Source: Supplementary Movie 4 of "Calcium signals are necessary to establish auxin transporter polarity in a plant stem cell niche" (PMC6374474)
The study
The authors image dissected Arabidopsis inflorescence shoot apical meristems (SAMs) with fluorescent reporters, using mechanical perturbation and calcium-blocking chemicals, to ask how cytoplasmic calcium relates to the polarity of the auxin transporter PIN1 and to microtubules.

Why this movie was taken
It records a SAM expressing the calcium sensor GCaMP6f (brighter when cytoplasmic calcium rises), a second sensor beside R-GECO1. No mechanical stimulus or inhibitor is described for it; dissected SAMs rested about 15 min before imaging. Single panel: close-up from above, a confocal projection in false colour, apparently dark blue (dim) through magenta to white (bright). The rainbow bar is labelled Time; its relation to the cell colours is not explained. Scale bar 20 µm. The description gives 13 optical slices per stack, one stack per 3.2 s, 33 stacks over 2.126 min, but the printed clock runs from 0 to about 10 min 8 s, so the timing is unsure.

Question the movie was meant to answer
How does the GCaMP6f signal behave in space and time in cells of a SAM that is not deliberately stimulated?

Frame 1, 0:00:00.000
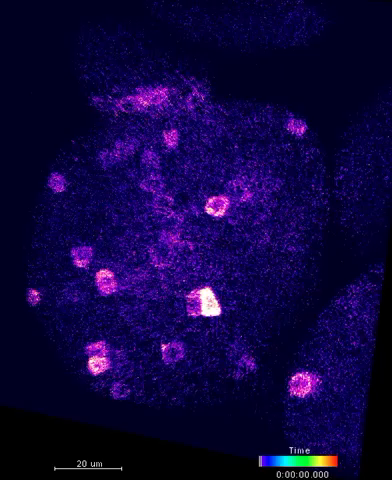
The shoot apical meristem is a dome of small dividing cells, with young flower primordia forming around its flanks. Its surface cells carry PIN1 at the plasma membrane, and PIN1's polarity directs auxin to where organs will start. Plant cells normally keep cytoplasmic calcium very low, using pumps that move it into the wall, vacuole and ER. When channels open, calcium rushes in, and GCaMP6f reports the rise by brightening. With no deliberate stimulus here, the movie asks what calcium does in the meristem at rest, though dissection itself may leave some stress.

At this moment most of the dome is near baseline, while about a dozen scattered cells, plus one in a neighbouring primordium, have high calcium. The elevation is largely cell by cell: the brightest cell meets a much dimmer neighbour at a sharp edge, so calcium is not equalising freely between them. Several cells glow as rings around a dimmer centre, as expected if the sensor reports cytoplasm around a nucleus or vacuole. An elongated patch at the boundary with another primordium, and faint patches across the dome, suggest weaker activity in groups of cells.

One frame cannot separate brief calcium spikes from lasting elevation, damaged cells or uneven sensor expression; cells that switch on and off would favour spikes.

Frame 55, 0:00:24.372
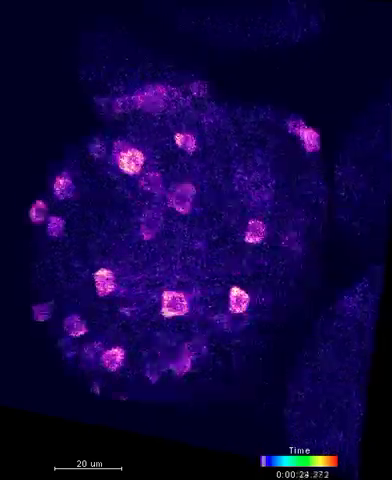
Calcium is spiking in individual meristem cells, each on its own schedule. The brightest starting cell dims within about 5 s and is back near baseline by about 19 s, while a cell on the dome's flank climbs to near saturation at 19 s and is already falling now. The lit primordium cell dims, brightens again by 14 s, and is quiet by 24 s. Since some cells rise as others fall, uneven expression or a focus shift cannot explain the pattern, and recovery argues against dead, calcium-flooded cells. Probably channels open briefly, then pumps and exchangers clear the calcium.

Some spikes appear in neighbours one after another. Beside a lit pair near the dome's edge, an adjoining cell joins by 5 s and stays high after the pair fades, and cells on either side of the brightest pair are now lit. A local relay could do this, but so could coincidence among many active cells. There is no dome-wide wave. The clock's digits are smeared here: it advances about 4.8 s per image, which makes this moment about 34 s, and spikes much shorter than one step would be missed.

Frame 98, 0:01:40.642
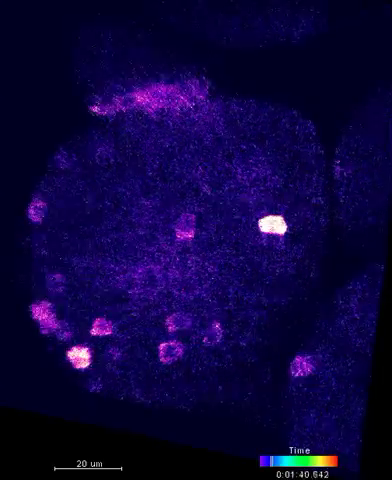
Calcium spikes now tend to cluster, as a local relay would produce. On the dome's flank, one cell already active at about 34 s reaches saturation by about 43 s. By 53 s it has dimmed while several adjoining cells are lit, and by 91 s the group is quiet. Nearby, a chain of touching cells lights by 48 s, then a cell beside them climbs from dim at 67 s to saturation by 81 s and is still saturated now. On the opposite rim, a pair lit at 58 s becomes a column of touching cells by 72 s. A signal crossing walls or plasmodesmata could recruit neighbours, but a shared local trigger, or coincidence, would look similar. Spread isn't automatic: the saturated cell's neighbours are now dark.

Spike duration therefore varies, probably with how long channels stay open. The boundary patch stays lit throughout, either because calcium is held high there or because those cells carry more sensor or overlap in depth. Far fewer cells are active than at 53 s, mostly around the periphery. Dissection stress may be easing, or activity may simply fluctuate; sensor loss is unlikely given the saturated cell.

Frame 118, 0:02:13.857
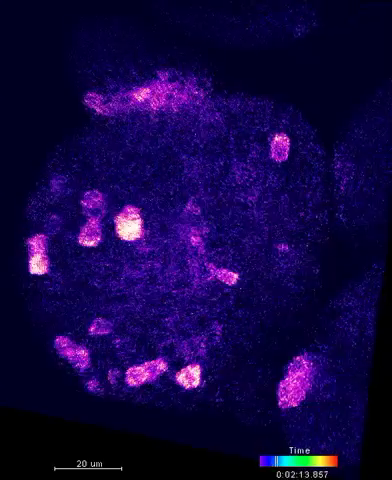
Calcium activity now appears in touching cells one after another, as a local relay would produce. Near the dome's edge, a ring-like cell lit at 1:40 is followed by touching cells on one side by 1:50. By 2:00 the far end is brightest, and by 2:09 the starter has faded. On the flank, a cell saturates at 2:00, then the adjoining cell is the brighter at 2:14. In the neighbouring primordium, one lit cell becomes a patch spanning several cells' area.

Each step takes seconds by the clock, so if this is a relay, each cell probably has to open its own channels before the next responds; a shared trigger with staggered delays, or chance among many active cells, remains possible. The earlier saturated cell drops sharply by 1:50, then lingers low before clearing by 2:09, without recruiting a bright neighbour.

A cluster dark at 2:00 is lit by 2:09, one cell saturating by 2:14. This rebound weakens my suggestion that activity was declining as dissection stress eased; fluctuation fits better.

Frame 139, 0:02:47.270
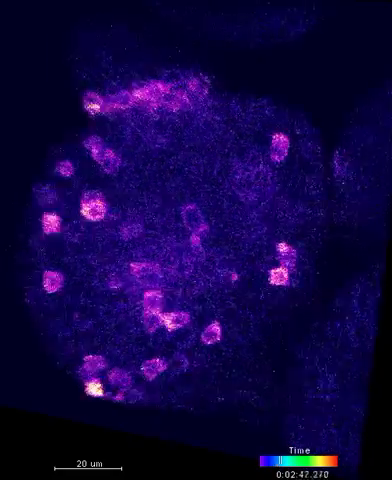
Calcium activity moves along touching cells without obvious weakening, as a regenerative relay would. Near the dome's edge, the cell and pair lit at 2:14 are followed by an adjoining cell that saturates at 2:19. The next cell outward is clearly lit by 2:28 and is the brightest in the field now, while those behind it dim. A signal that does not shrink along the chain argues against passive calcium leakage and suggests each cell opens its own channels, though sensor level may vary between cells and the brightest cells are near the display's limit. That outward cell had already been lit between about 1:55 and 2:09, before the cell supposed to trigger it, so it may be firing on its own schedule, and recent activity did not stop it responding.

On the flank, one cell's spike ends by 2:38 as its neighbour peaks. Cells in the dome's interior, nearly dark at 2:14, now form a moderately lit group, so activity isn't confined to the periphery. One cell on the opposite flank has stayed elevated since 1:50, far longer than most spikes.

The primordium patch shrinks by 2:28 and is nearly gone by 2:38, so it was only a longer transient.

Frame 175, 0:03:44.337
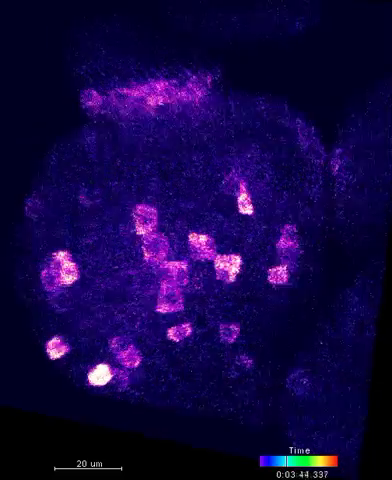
Calcium activity now travels in runs through the dome's interior, so local sequences aren't special to the flank. The interior group seen at 2:47 is largely quiet by 2:57. One cell starts faintly at 3:06 and is saturated by 3:15 with a column of touching cells lit below it. Activity then extends the other way: the adjoining cell is lit by 3:25, and the one beyond saturates at 3:35. The link cell stays dimmer than both, so a weak response can apparently still pass the signal on, each cell setting its own amplitude. By 3:44 the column is dark and cells alongside it are lit.

Any refractory period can't last long: a flank cell lit at 2:47 is dark by 2:57 and fires again by 3:35. The cell I described as elevated throughout on that flank stays up until about 3:20, some 90 s in all, is dark by 3:25, and flickers back weakly at 3:35. Its channels may have reopened repeatedly, or its calcium removal may be slow. Only the boundary patch remains continuously lit. Near the edge, another cell saturates at 3:35 and holds.

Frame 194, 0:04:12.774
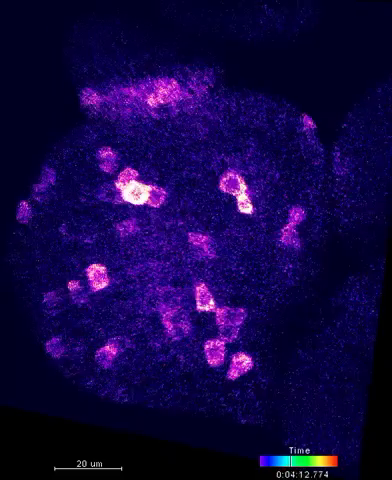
Calcium activity shifts within the dome's interior and toward its flank, without a clean order or fixed speed. As the last cell of the earlier run and its link cell fade, a pair touching the link, moderately lit before, peaks by 3:49. While the pair declines, a cell beside it is bright by 3:59 and saturates by 4:03. By 4:12 several cells further out are lit, but one of these was already glowing at 3:44 and peaked at 3:59, as early as the cell that would have triggered it. Outward handoff is therefore only one reading; overlapping independent spikes are another. The pair does not refire in this time, which fits brief refractoriness.

Another run starts from a single cell at 3:59. Its neighbour joins by 4:08 and is saturated at 4:12, with a third touching cell lit and the starter dimming, so the later cell becomes the brighter.

Elsewhere a narrow cell stays near saturation from 3:49 to 4:08, yet its neighbour, weakly lit at 3:49, peaks only at 4:08. Some cells probably respond only after a signal builds to threshold, though independent timing could explain that delay. The boundary patch persists.

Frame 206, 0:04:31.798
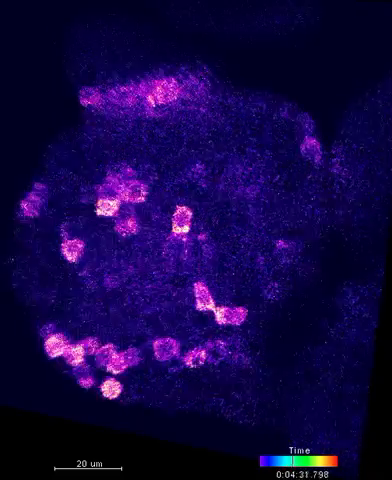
Meristem cells along the dome's flank are being recruited into a broken arc of calcium activity, the widest clustering so far, though probably not as one wave. A few cells there are dim at 4:12. One brightens by 4:18, its neighbours peak with it at 4:27, and by 4:31 a longer row of touching cells is moderately lit. A second patch further along the flank rises separately, so several local relays, or independent spikes, probably overlap.

Calcium activity also spreads from the cell saturated at 4:12. Cells on its opposite side light from 4:18 and near saturation by 4:27, and one outlasts it as it dims by 4:31.

Not every response is a handoff: an interior cell lit by 4:22 is still high at 4:31, whereas the cell touching it has flashed at 4:27 and faded. Each cell's channels and pumps probably set its own duration. The boundary patch persists with little change, unlike the spiking cells.

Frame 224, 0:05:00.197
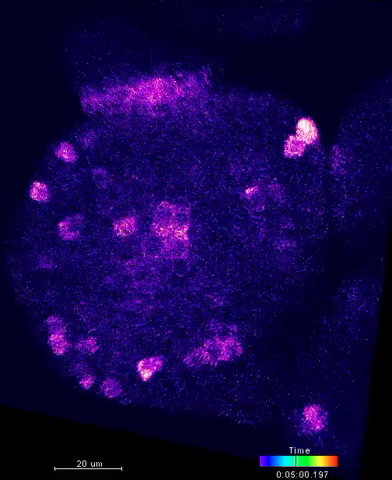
Calcium activity in the dome's interior spreads through a compact block of cells rather than along a chain. The cell still high at 4:31 dims by 4:41 as two cells beside it begin to glow. Another neighbour is bright by 4:46, and at 4:50 a block of about four is lit together. The peak then shifts to the two later cells by 4:56, and all are fading at 5:00. The starter is moderately lit again at 4:50, so any refractoriness is short or partial.

The flank arc breaks up instead of advancing as a front, which supports several local relays. One touching pair intensifies to saturation by 4:46, then fades into a weak patch, while other members dim separately.

New activity starts elsewhere: on the opposite flank, one cell fires by 4:56 and the adjoining cell joins by 5:00, when an isolated cell, probably in a neighbouring primordium, also lights. The boundary patch persists but grows more diffuse, leaving its cell-level dynamics unclear.

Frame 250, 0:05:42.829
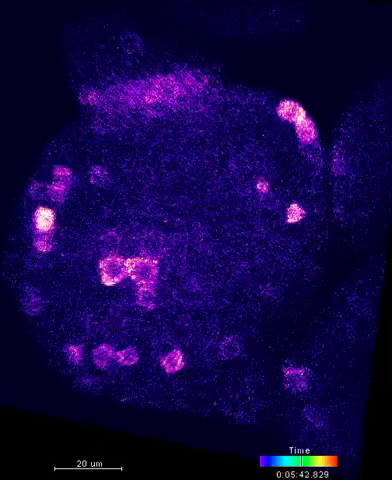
Meristem cells can refire quickly, so brief refractoriness is a weaker explanation for the movement of calcium activity than I suggested. On the dome's flank, one cell saturates at 5:14, drops about halfway at 5:19 and is saturated again at 5:28. Its channels probably reopen before calcium is fully cleared. It is dark by 5:42, when cells on either side are lit. Near the dome's edge, a bright cell fades by 5:14, then relights as the adjoining cell saturates at 5:28, and both are saturated by about 5:33. Activity there may be passing back into a recently active cell.

In the interior, two cells of the fading block brighten again by 5:09 before the block fades by about 5:19, as a separate cell saturates. Dim cells nearby begin to glow at 5:28, and by 5:33 a touching cluster is lit. The first cell is then quiet by 5:42, while two cells remain high as rings. Activity may have converged from more than one source.

A cell in the primordium beyond the boundary patch flashes at 5:33 and is nearly gone by 5:42, so spiking occurs there too. The patch itself persists.

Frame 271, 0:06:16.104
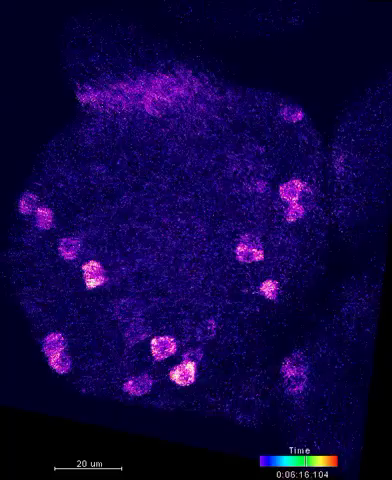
Calcium activity keeps migrating through touching cells of the dome's interior. By 5:47 one of the two ring-like cells goes quiet as a cell beside the other begins to glow; by 5:52 two cells there are bright, while the remaining ring dims. A cell on the opposite side of that ring rises abruptly by 5:57, saturates at 6:01 and is still lit now, so the activity probably branched, unless that cell fired independently.

Repeated firing is now clear. Two nearby cells on another flank weaken together at 5:52, then return in sequence, one saturated by 5:57 and the other by 6:01. This further weakens any long refractory period; a shared or exchanged signal may coordinate them.

Recovery differs between cells. A flank pair stays bright until 6:01, whereas a primordium cell beyond the boundary patch flashes at 5:47 and is gone by 5:52. Differences in channel opening or calcium removal could explain this. The boundary patch persists.

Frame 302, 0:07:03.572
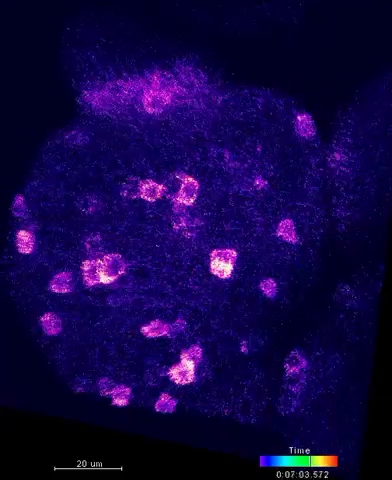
Calcium activity in the meristem dips and then rebounds across several separate clusters, so fluctuation continues. On one flank, a lit pair recruits touching cells into a near-saturated column by 6:30. By 6:39 its middle has dimmed, leaving two separated cells lit. A small cell beside the upper one begins to glow, and is saturated by 6:49 and still at 6:54, before falling near baseline. The relay, if it is one, can therefore turn sideways.

Activity can also return. On the opposite side, a bright interior cell is dark by 6:30, an adjoining spot nears saturation at 6:49, and by 7:03 two touching cells are lit, one at about the original cell's position. That cell has probably recovered and been recruited again, though it could have refired independently.

An interior group nearly dark at 6:39 peaks around 6:54, then persists partly as rings. The boundary patch persists with a cell-sized bright spot from 6:39, suggesting one longer response within it.

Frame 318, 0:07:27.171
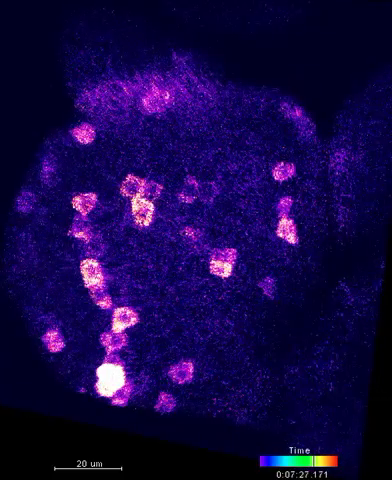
Calcium activity links separate active sites into a long, nearly continuous chain of touching cells, the longest run so far. Near the dome's edge, a bright pair is followed by an adjoining cell that saturates at 7:08. By 7:12 a weakly lit row of cells reaches a moderately active cell further along, which is saturated by 7:17 as the row goes dark, consistent with a handoff. From there the chain turns into the interior: one of its cells glows weakly at 7:12, and by 7:22 lit cells link the saturated cell to the pair active since 7:03. By 7:27 weaker cells extend it toward another cell lit since 7:08. Because several sites were active beforehand, the chain probably filled in from more than one source rather than travelling one way as a single wave.

Refiring continues: an interior cell and a flank cell dim at 7:12 and are bright again by 7:22. At another edge, a cell saturates at 7:08, a touching pair is lit at 7:22, and both fade by 7:27. The boundary patch persists.

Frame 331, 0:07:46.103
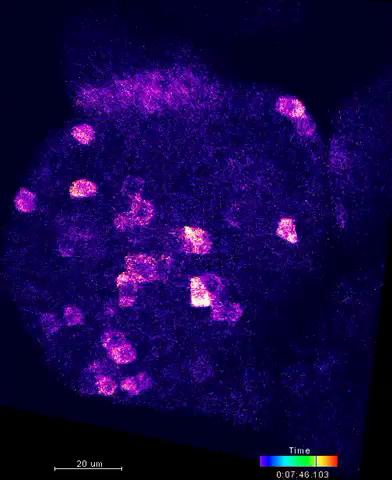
Calcium activity moves from the long chain into the dome's interior while the chain breaks up behind it. The end formed by the long-active pair dims by 7:31 and is nearly dark by 7:36, when weakly lit cells branch inward from the middle. By 7:41 two of these are bright rings, and by 7:46 they too are fading. The activity therefore changed direction, as expected if whichever neighbours are ready to respond set the route.

Nearby, a bright cell fades as an adjoining cell glows at 7:36 and nears saturation by 7:41. A cell on its other side was already lit by 7:31, so either could have recruited it, or both together.

Onset speed also differs: another interior cell climbs over about 15 s, perhaps because its channels open gradually. The saturated edge cell falls steeply after 7:31, so its calcium removal still works. A primordium cell beyond the boundary patch flashes only at 7:31. Within the patch, the cell-sized bright spot fades while diffuse signal remains, supporting a transient response over a persistent background.

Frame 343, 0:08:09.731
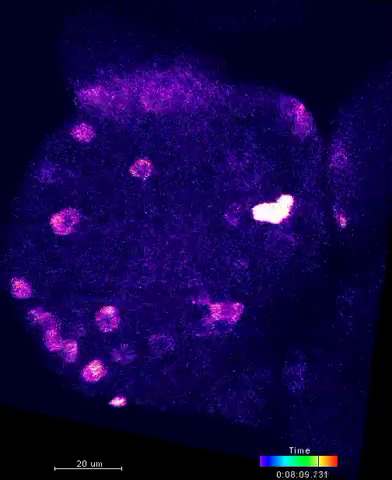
Calcium activity on one flank passes through three touching cells without weakening. A lit cell saturates at 7:50, and by 7:56 its neighbour is the brighter. At 8:00 cells on the inner side glow weakly, and by 8:05 one of them is saturated with that neighbour while the starter has faded well down. Both are still saturated now. A local relay in which each cell opens its own channels fits this better than leakage from the first cell, though the starter had also fired alone at 7:36. Across the crease from this flank, a small spot in another primordium lights by 7:50 and stays lit.

The long chain's interior remnants go quiet by 8:05. Nearby, a saturated cell dims while touching cells stay lit, one of which was active before it; they outlast it, and only part of the group remains lit now.

On the opposite flank, two touching cells exchange dominance: the initially brighter one is dark by 8:09 while its partner persists. Further along, a row of touching rim cells lights within about 5 s, too quickly here to order its members. An edge cell falls near baseline by 7:50 and refires by 8:00, another sign of rapid recovery. The boundary patch persists.

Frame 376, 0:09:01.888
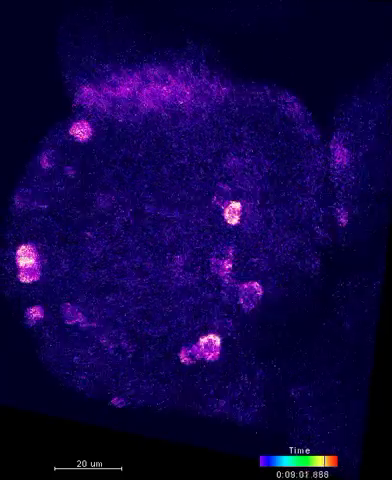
Calcium activity hands inward on one flank, although the saturated cell passes it on slowly. It has been near saturation since 8:05 and holds through 8:38, over 30 s by the clock, while its saturated partner is already dark by 8:19. A cell on its inner side begins to rise by about 8:33, is clearly lit at 8:43 as the saturated cell dims, and saturates by 8:52; the next touching cell is the brighter at 9:01. Recruitment so late in a long response fits a neighbour that needs a build-up or recovery time before its channels open. Another cell further inward saturates separately by 8:19 and clears by 8:33.

On the opposite rim, the row lit at 8:09 peaks by about 8:14. Further along, one cell lights by 8:24, the next by 8:33, and a third joins by 9:01, after the first has gone quiet. Not everything is relayed: an interior cell near saturation at 8:33 gains touching partners by 8:43, but as they fade, a bright pair appears by 9:01 several cells away with no lit bridge, so it probably started independently.

Two edge cells nearly clear, then refire by 8:52. The spot across the crease stays lit, and the boundary patch persists.

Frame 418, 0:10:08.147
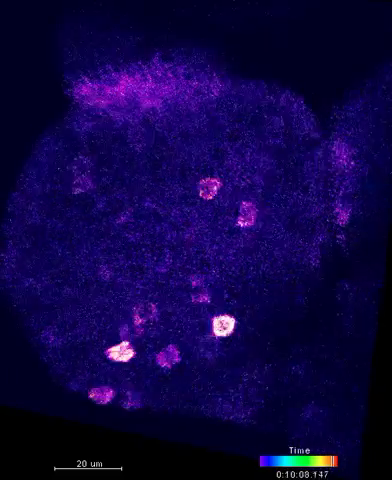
Calcium activity swells through the dome's interior, then subsides. Two separate cells are lit at 9:11 near a saturated touching group; one fades while the other peaks at 9:20. By 9:30 the cell below that one is bright, and by 9:39 a cluster links it to a cell left over from the earlier lower pair. That remnant had been dimming but saturates again, so it was probably re-excited before fully recovering, though it could have refired by itself. A cell close to the cluster is lit at 9:53 and saturated now, as most of the cluster darkens.

The flank pair gives way to an inner neighbour saturated at 9:20; a cell of the flank group then peaks again at 9:35-9:40, and this flank is quiet now. Another cell, lit at 9:30 and dim at 9:39, now saturates. The boundary patch and the spot across the crease persist.

With no deliberate stimulus, this meristem therefore sustains asynchronous, repeated spikes that often fall in touching cells, without a dome-wide wave. Some of this is probably relayed, but much could be coincidence. A residual dissection response remains possible, and PIN1 polarity isn't tested here.

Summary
The meristem's surface cells keep cytoplasmic calcium low. Individual cells then raise it in transient spikes, which GCaMP6f reports, probably by opening channels and then clearing the calcium with pumps and exchangers. About a dozen scattered cells are high at 0:00. The brightest is near baseline by about 19 s, while others start on their own schedules. A typical spike lasts about 15 s by the clock and most last 5–40 s, but one flank cell stays up for about 90 s (1:50–3:20). Some cells refire before clearing fully (saturated at 5:14, about half at 5:19, saturated at 5:28).

Activity often appears next in touching cells: near the dome's edge (2:14–2:28), through the interior (3:06–3:35), along a broken arc on the flank (4:18–4:31) and in a long chain (7:08–7:27). Across the whole movie, however, spikes one cell apart start within about 15 s of each other only about 1.1–1.4 times as often as chance predicts. Local relays may exist, but many of these runs are probably coincidence among many active cells. Activity dips and rebounds, and several cells still spike at 10:08. The boundary patch stays lit throughout. No wave crosses the dome.

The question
In this meristem, with no deliberate stimulus, calcium is dynamic and patchy: single cells and small groups spike asynchronously and repeatedly against a mostly low background. The movie answers this clearly as description. The different active cells at 0:00, 2:47, 5:00, 7:27 and 10:08 show it, as do the refiring at 5:14–5:28 and the chain at 7:27. It answers only partly whether cells signal to each other. The clock is probably right: there are about 128 distinct images some 4.8 s apart, which suits 13 slices at 0.3 s each and cannot be the 33 stacks described. Spikes shorter than one step are missed. Ten minutes may also be too short for slower events: in the study's R-GECO1 movie, calcium rises across most of the meristem about every 19–27 min. In its lanthanum-treated meristem local flickers are much rarer, which fits spikes that need calcium channels, though the samples and settings differ. One dissected sample cannot separate normal behaviour from residual injury response, and nothing here tests PIN1 polarity or microtubules.

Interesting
1. Activity sometimes passes along touching cells without weakening (2:14–2:28, 7:50–8:09). This could mean regenerative signalling through plasmodesmata or the wall. Low to moderate confidence, because neighbour timing is only slightly above chance and some supposed followers were already firing. Test: trigger one cell by laser and compare neighbour recruitment over chance, with plasmodesmata closed or calcium channels blocked.

2. The boundary with one primordium stays bright while dome cells spike. In a second GCaMP6f meristem of the study, before ablation, the boundary is also about three times brighter than the dome centre in a single optical section. Boundary cells are under highly anisotropic mechanical stress [PMC4666715], so sustained calcium could reflect it; higher sensor expression is as likely. Low confidence. Test: use a ratiometric sensor at higher axial resolution, then alter turgor.

3. The study's ablated GCaMP6f meristem shows what a strong injury response looks like: a wave covers most of the dome within about 20 s, and as it fades scattered single cells flicker, much like this movie. Mild residual dissection injury could therefore produce similar spiking. Low confidence. Test: compare spike rates after longer rest, and in undissected shoots. The imaged depth also probably drifts here: the dome's outline moves outward by several micrometres on two sides, the boundary patch more than doubles in area, and parts of two primordia fade. Tissue swelling is not needed to explain this, and cell positions are too scattered to show it.

